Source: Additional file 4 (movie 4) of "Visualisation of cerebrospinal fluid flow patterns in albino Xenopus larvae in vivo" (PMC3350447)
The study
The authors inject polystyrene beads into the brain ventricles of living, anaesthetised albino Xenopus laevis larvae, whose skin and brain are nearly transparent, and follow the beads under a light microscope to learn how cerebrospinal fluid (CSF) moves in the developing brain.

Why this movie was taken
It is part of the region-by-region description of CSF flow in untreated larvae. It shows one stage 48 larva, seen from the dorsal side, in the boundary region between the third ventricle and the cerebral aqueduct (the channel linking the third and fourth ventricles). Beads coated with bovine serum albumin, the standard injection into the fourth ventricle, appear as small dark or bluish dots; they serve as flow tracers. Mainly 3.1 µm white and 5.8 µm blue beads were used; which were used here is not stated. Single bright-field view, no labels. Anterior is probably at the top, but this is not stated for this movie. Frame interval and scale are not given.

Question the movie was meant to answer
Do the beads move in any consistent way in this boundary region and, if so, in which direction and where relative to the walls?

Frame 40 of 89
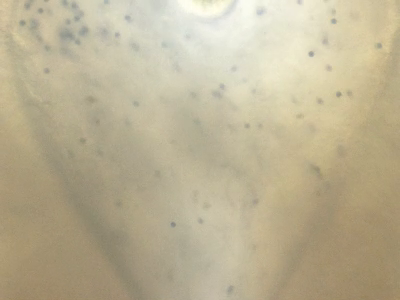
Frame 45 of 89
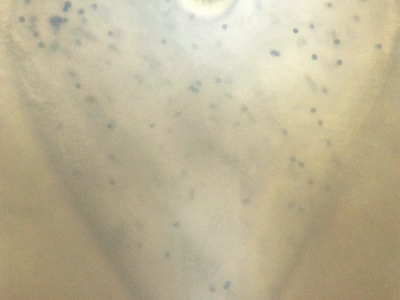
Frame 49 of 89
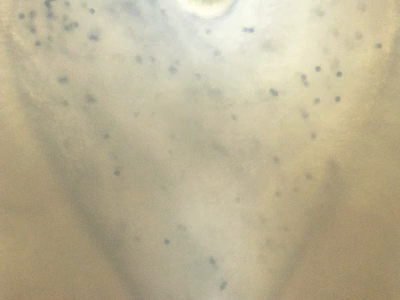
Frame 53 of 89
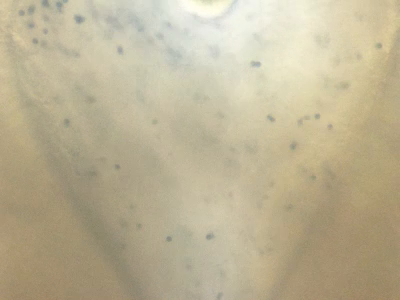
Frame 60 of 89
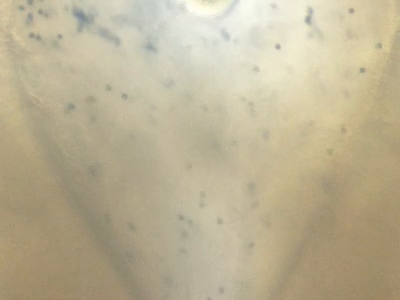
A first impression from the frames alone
Multi-bead aggregates climb out of the narrows, stall and descend again while neighbouring beads keep climbing. Seen: an apparent doublet at the mouth rises slightly in frames 38-43, stalls around 45-48, then slips back by 49-53. At the same time, a bead only a few bead diameters away climbs steadily past it. The rotating clump does something similar: it climbs in 67-71, stalls and rotates in 73-76, then drifts inward and back toward the narrows while blurring in 78-86, although nearby beads climb. A weaker candidate rises, stalls and blurs in 16-28. The notes describe the pieces separately, but joined together they are single-object U-turns opposite to the surrounding return. Because neighbours do not reverse, a pulse is unlikely. Established knowledge: polystyrene is slightly denser than water and aggregates settle faster than single beads; the earlier notes cite work in Xenopus where dorsal aqueduct flow runs rostrally and ventral flow caudally. Inference: the aggregates may change depth, perhaps by sinking, into an underlying layer that flows back into the aqueduct. They would then act as probes of a stacked two-way flow. A doublet that climbs throughout 76-89 shows that not every aggregate does this.

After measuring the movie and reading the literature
Beads of all sizes U-turn at aqueduct mouth
At the mouth of the brain aqueduct in one frog larva, a few beads drift forward, stall and turn back, and because sharp single beads do this as well as clumps, local fluid flow explains it better than clumps sinking, although no test here measured depth.

At the rear end of the third ventricle, where it meets the aqueduct, most mid-channel beads stream forward and most wall beads stream back. The first reader saw two clumps climb, pause and go back while neighbours kept climbing, and proposed that clumps sink into a deeper returning layer. Depth cannot be tested here: there are no focal stacks or side views.

The U-turns are real. A doublet turns at about (224,284) around f47; a three-bead clump rises from f63, stalls and rotates at about (160,228) in f73-76, and slides back by f87. Eight of 36 mouth tracks turn this way and none the other way; nine settings give 6-8 against 0-1.

The claim that clumps are special is not supported. Two sharp single beads turn 14-17 pixels from the clump's apex, in f42 and f53, and leave the same way. Doublets also climb through; the bead passing the first doublet is one. Turning was seen in 2 of 6 aggregates and 5 of 29 singles (p=0.58), too few to exclude a size effect. Settling of roughly 1-2 um/s is small beside in-plane motion of about 50 um/s or more, using scale and frame rate inferred from Fig 3c.

Local fluid recirculation carrying all beads alike is the better account. Position may matter: at one line the two leftmost of eight climbers turned and the six others did not (p=0.036, chosen afterwards), and all four tracks crossing left of x=182 turned; but two turned further right, lower down.

Two measurements went against my first reading. Beads that climb through lose contrast as much as those that turn (end/peak 0.35 against 0.42), so blur does not show that turners change layer. And in movie 2, probably the same larva, three of 74 tracks turn on the left, but most left-side climbers at x 165-180 do not. A dorsal-to-ventral hand-over, suggested by the paper's two-layer aqueduct, and a flat eddy both remain open. Movies 6 and 7, inside the aqueduct, show 1 of 135 and 0 of 70.

The paper does not describe the turn, but Fig 3c plots the clump's hook unlabelled; projecting f66-79 reproduces it. Fig 3b shows no evident hook. Xenopus OCT work already reports a closed circular midbrain flow and mixing through the aqueducts, which predicts such turns. Little is new: single beads and clumps reverse at the mouth, mostly on its left, in one larva.

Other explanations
(a) Aggregates sink into a lower counter-flow (first reader): about 7%. For: a clump and a doublet turn; 2/6 is nominally above 5/29. Against: two sharp single beads do the same; at least two doublets climb through (#158, #233); Stokes settling for 5.8 um beads is about 0.9 um/s, perhaps 1.5-2 um/s for a trimer (inference), so 3-4 um during its roughly 1.6 s turn, against about 50 um/s or more in plane. This uses the scale and rate inferred from Fig 3c, and the bead size is not stated for this movie.
(b) In-plane eddy at constant depth: about 30%, and the likeliest for the f37-53 doublet. For: smooth arcs at a steady place, and blur does not separate turners from climbers. Against: the clump and #120 go blurred, sharp, blurred while nearby beads are sharp.
(c) Pulse, larval movement or stage shift: below 3%. Neighbours climb in the same frames; no duplicate frames; frame differences steady.
(d) Mis-linking: below 5% for #98, #107, #120 and #186, followed by eye; open for #129 and the late part of #52.
(e) Wall or cilia contact holding the clump: about 5%. It rotates at the stall, but single beads stall there and it leaves at flow speed.

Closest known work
Nearest: PMC6470164 (passages opened), OCT in Xenopus. Same: a closed circular midbrain-ventricle flow (FF3), forward dorsally and backward ventrally, so objects must cross between streams. Differs: sagittal view, stage 45, endogenous particles; no turns at the third-ventricle mouth in the passages read.
PMC3350447 (source, opened): counter-flow in the aqueduct and the hook in Fig 3c; lacks the turn itself. PMC7731788 (passages opened): injected beads at stage 49, bidirectional flow across all aqueducts with continuous mixing; no single-bead U-turn in those passages. PMC3848805 (passages opened): Xenopus ciliation and CSF flow; nothing on turning at the mouth. PMC7017332 (passages opened): whirls in the mouse ventral third ventricle; other species and place.
Left as new: only the small description that single beads and clumps reverse at the mouth, mostly on its left, in this larva.

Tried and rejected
Aggregate-only turning: rejected, sharp single beads turn. Settling: disfavoured by a Stokes estimate. Global pulse: rejected by simultaneous climbers. Duplicate or spliced frames: none found. Blur as evidence of a layer change: tested against climbers and withdrawn. Left-position rule in movie 2: weak. Midline speed with height: too few tracks. Defocus sign: not readable. Frame shuffling: only a weak null, since it destroys all tracks.

